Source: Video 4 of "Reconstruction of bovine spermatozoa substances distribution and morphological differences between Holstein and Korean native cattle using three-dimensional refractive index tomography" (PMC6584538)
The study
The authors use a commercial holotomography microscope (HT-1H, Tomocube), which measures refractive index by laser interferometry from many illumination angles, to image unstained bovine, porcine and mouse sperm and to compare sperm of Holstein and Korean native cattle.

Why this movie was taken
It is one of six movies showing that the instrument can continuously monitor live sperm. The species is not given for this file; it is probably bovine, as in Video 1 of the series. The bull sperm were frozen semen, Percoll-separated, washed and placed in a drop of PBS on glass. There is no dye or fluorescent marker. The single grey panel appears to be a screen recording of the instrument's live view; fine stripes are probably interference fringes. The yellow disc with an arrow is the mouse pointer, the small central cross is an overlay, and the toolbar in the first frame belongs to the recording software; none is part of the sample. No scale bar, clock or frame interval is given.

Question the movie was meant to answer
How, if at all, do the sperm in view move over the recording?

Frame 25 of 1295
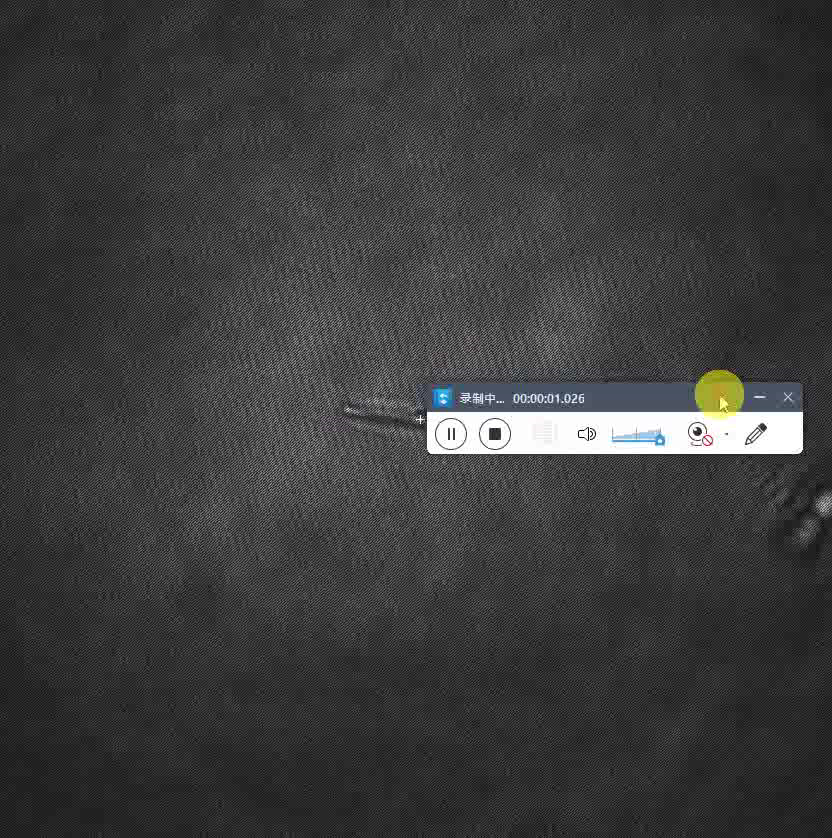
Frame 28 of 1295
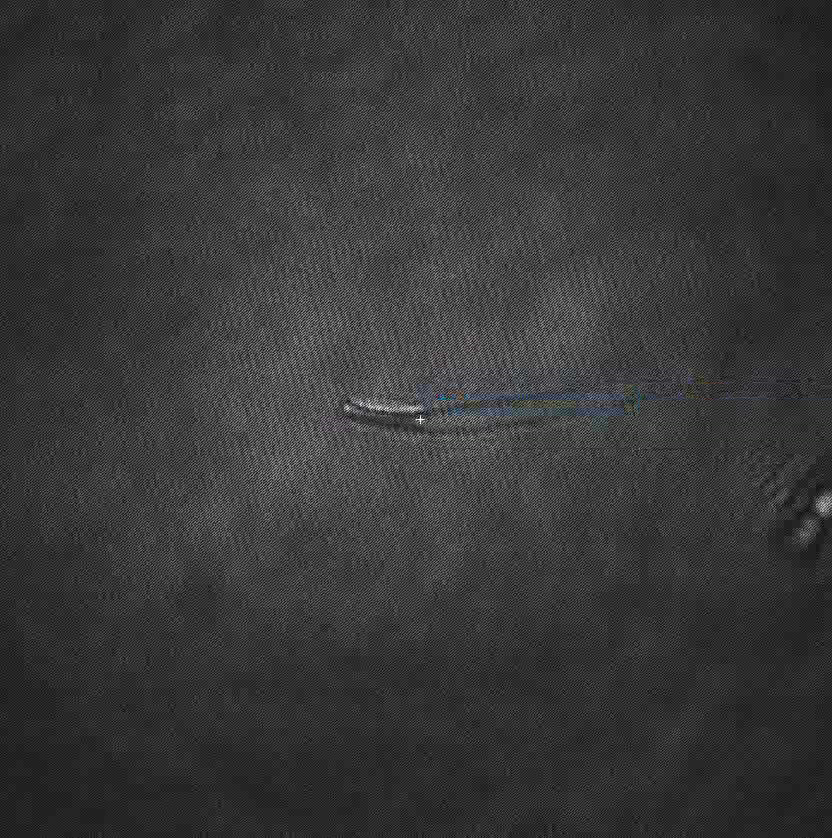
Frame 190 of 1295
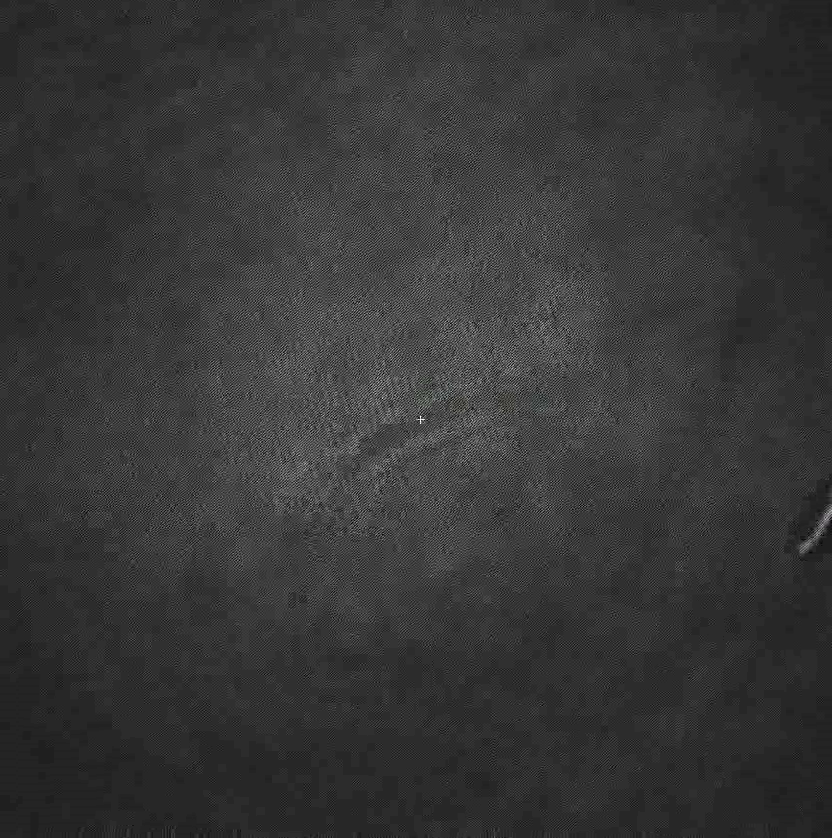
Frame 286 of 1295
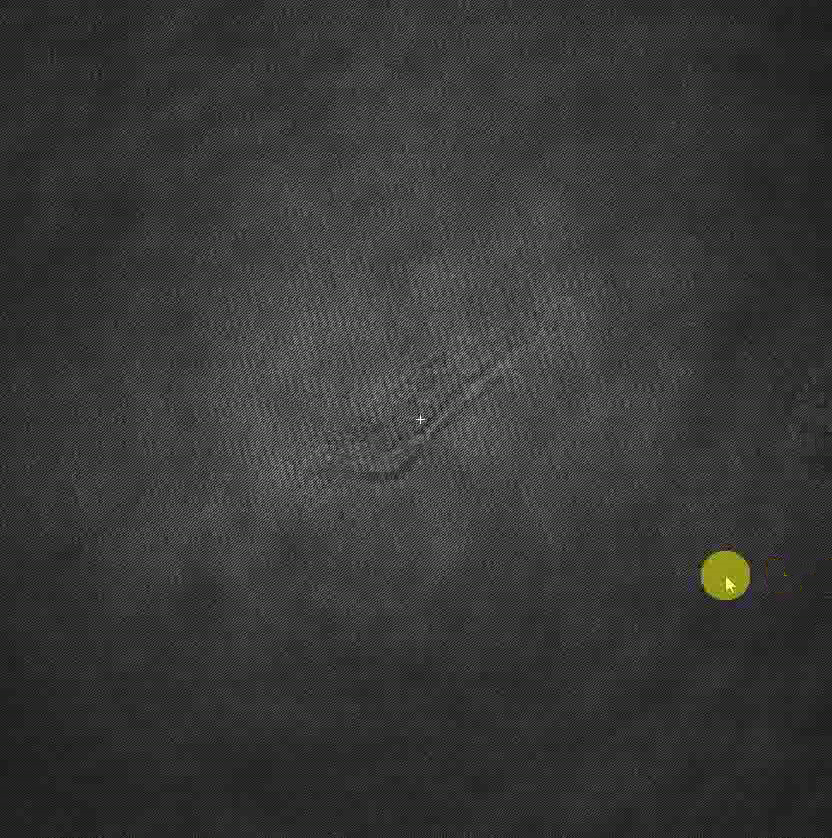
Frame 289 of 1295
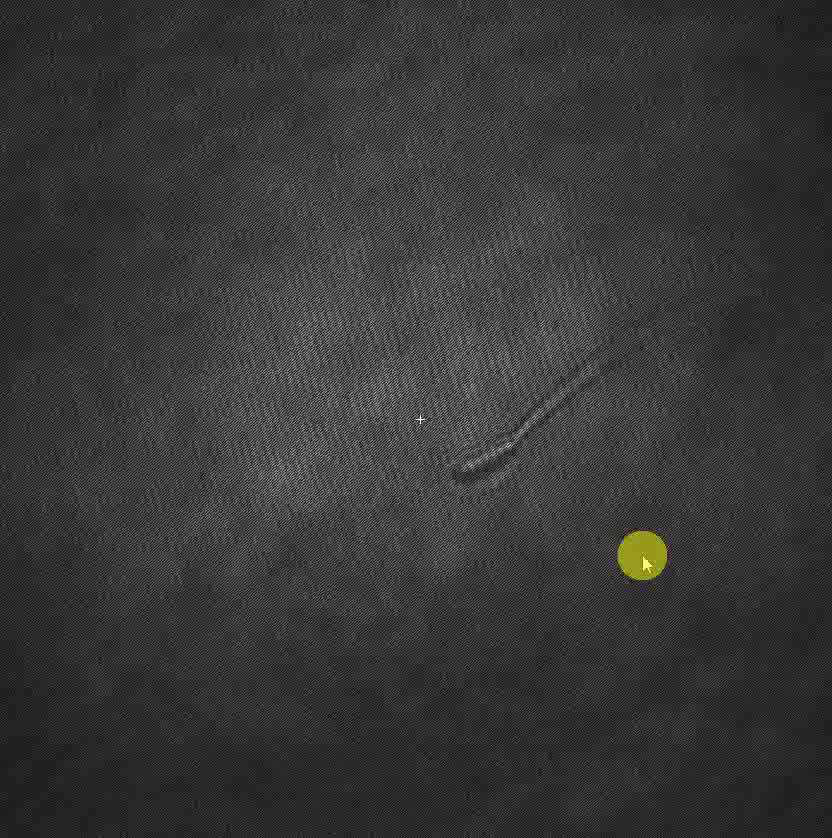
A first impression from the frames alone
The edge-on passes come in two alternating looks, suggesting that the cell turns through full rotations in one direction and does not rock back and forth. Seen: when the arc goes from dome to bowl (about 289-333, 813-850, 1180-1183), the head is a crisp, strongly refracting rod and the tail next to it is thin and sharp. When it goes from bowl to dome (about 592-629 and 998), the midpiece is a broad, banded, defocused stripe. The early pass near 111 fits less clearly. Inference: a stiff curved cell that keeps turning one way would point its arc toward the lens on one pass and away on the next, giving two alternating defocus signatures. A cell rocking through the same edge would probably show the same signature each time. The notes establish that the bend flips with the roll but leave open whether the rotation continues in one sense. A constant handedness would point to a chiral tail shape or a residual chiral beat. Operator refocusing is the main confound.

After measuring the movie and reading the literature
One sluggish sperm may roll one way
One barely swimming, curved sperm (probably bull) turned edge-on six times, and numerical refocusing of the hologram fringes left in the video leans towards slow rolling in one direction over rocking, but the decisive depth test of its bend could not be resolved.

The decisive test comes first: on which side of the cell does its arc lie in depth at successive edge-on passes? I tried it and could not resolve it. The curvature signal is near my single-frame error (0.4-0.8 um), and the closest proxy, head depth against tail depth, changed sign within passes and was often the same at the late part of P5 as at P4 and P6. What follows is weaker evidence from one cell.

The cell, labelled by its position in the caption list as abnormal sperm with low vitality, is a curved sperm that barely travels. Six times it turns edge-on and its arc flips. The two looks are real for the tail in 5 of 6 passes: broad and banded at P3 and P5, thin at P2, P4 and P6. P1 breaks the rule. The crisp head occurs in both kinds of pass and is no marker.

The fine stripes are the off-axis interference carrier. Enough survives compression to recover a complex field and refocus it. Injected filaments were recovered to within 1.4 um with the right sign. The proximal tail lay at +4.6 and +6.2 um at P3 and P5, and at -2.2, -0.1 and +0.3 um at P2, P4 and P6; P1 gave -1.2.

Refocusing is a true confound. The operator moved focus by tens of microns in 862-973. A reference cell was measured in only three passes. Where its depth matches closely (frames 835, 997, 1165), the tail still sits at +0.2, +6.4 and -1.0 um, but frame 997 is the only well-matched frame of P5. P2 and P3 have no reference.

Between passes the tail rises in 3 of 4 bowl segments and falls in 3 of 3 dome segments, only one of them clearly; the fourth bowl segment has five frames and the opposite sign. Around P6 the tail falls and then rises while the reference holds steady. Frames 865-967 fit no smooth roll and were excluded as out of range.

Taken together, lateral bend and depth trace a loop in one sense, as a roller would and a rocker would not. I put one-way rolling at about 55%, rocking with bobbing or pitching at 20%, and refocusing at 15%. Seen: the flips, alternating tail defocus and depth trends. Inferred: one-way rotation. Untested: cause and absolute handedness.

Three other movies, sampled, hold no comparable cell. The paper does not report this in the passages, supplement text or Figure 1 examined. One-way rotation is known for active human sperm and head spin for bovine sperm, so at most this is one unusually sluggish case of a known behaviour.

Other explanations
(1) Rocking or irregular roll combined with rise and fall or pitching of the whole cell, about 20%. For: only whole-tail depth was measured; head-tail order is mixed; other cells pass close by (814-840, 961-979). Against: the bobbing must stay in step with the lateral flip for about two cycles.
(2) Operator refocusing makes the looks, about 15%. For: swings of tens of um in 862-973 and a focus change around 118-190; no reference at P2 and P3; only one well-matched P5 frame. Against: frames 835, 997 and 1165 at reference -22.4 to -23.5 um still differ by 6-8 um; around P6 (1141-1237) the tail falls then rises while the reference stays within -22.6 to -23.8 um.
(3) Pure rocking through the same edge, about 10%. Against: P3 and P5 should then match P2, P4 and P6 in depth, and do not. For: P1 does match them.

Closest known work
Nearest: PMC10729817 (opened at passages). All rotating human sperm turn counterclockwise seen from head to tail; 2D imaging cannot give direction, and head contrast depends on focal plane. Same: one-sense rotation and focus-dependent looks. Different: active human swimmers, multi-plane imaging, many cells. Left as new: at most one sluggish, probably bovine cell.
PMC6199306 (opened at passages): bovine sperm head-spin angular velocity by dual-view holography. Same: probable species, holography. Different: free swimmers, population statistics.
PMC6023239 (abstract only): mouse sperm roll CW then CCW, the precedent for the rocking rival.
PMC9790903 (abstract only): roll chirality of human sperm in an optical trap, judging orientation from off-focus patterns.
PMC8387022 (abstract only): bovine rolling and navigation.

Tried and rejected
Head depth by minimum amplitude variance: scattered over the whole range. Quadratic depth fit along the tail: noisy; control shows single-frame curvature SD 0.4-0.8 um. Head-minus-tail order by zero crossing: mixed signs within P3 and P5, and late P5 the same sign as P4 and P6; I treat it as unreliable because the edge-on head is a strong phase object, but it does not support the claim. Long-range refocusing of frames 853-976 by phase sharpness: erratic. Tail depth in 865-967: excluded as out of range. First path tracers failed and were replaced. Crisp head as the mark of dome>bowl passes: rejected.

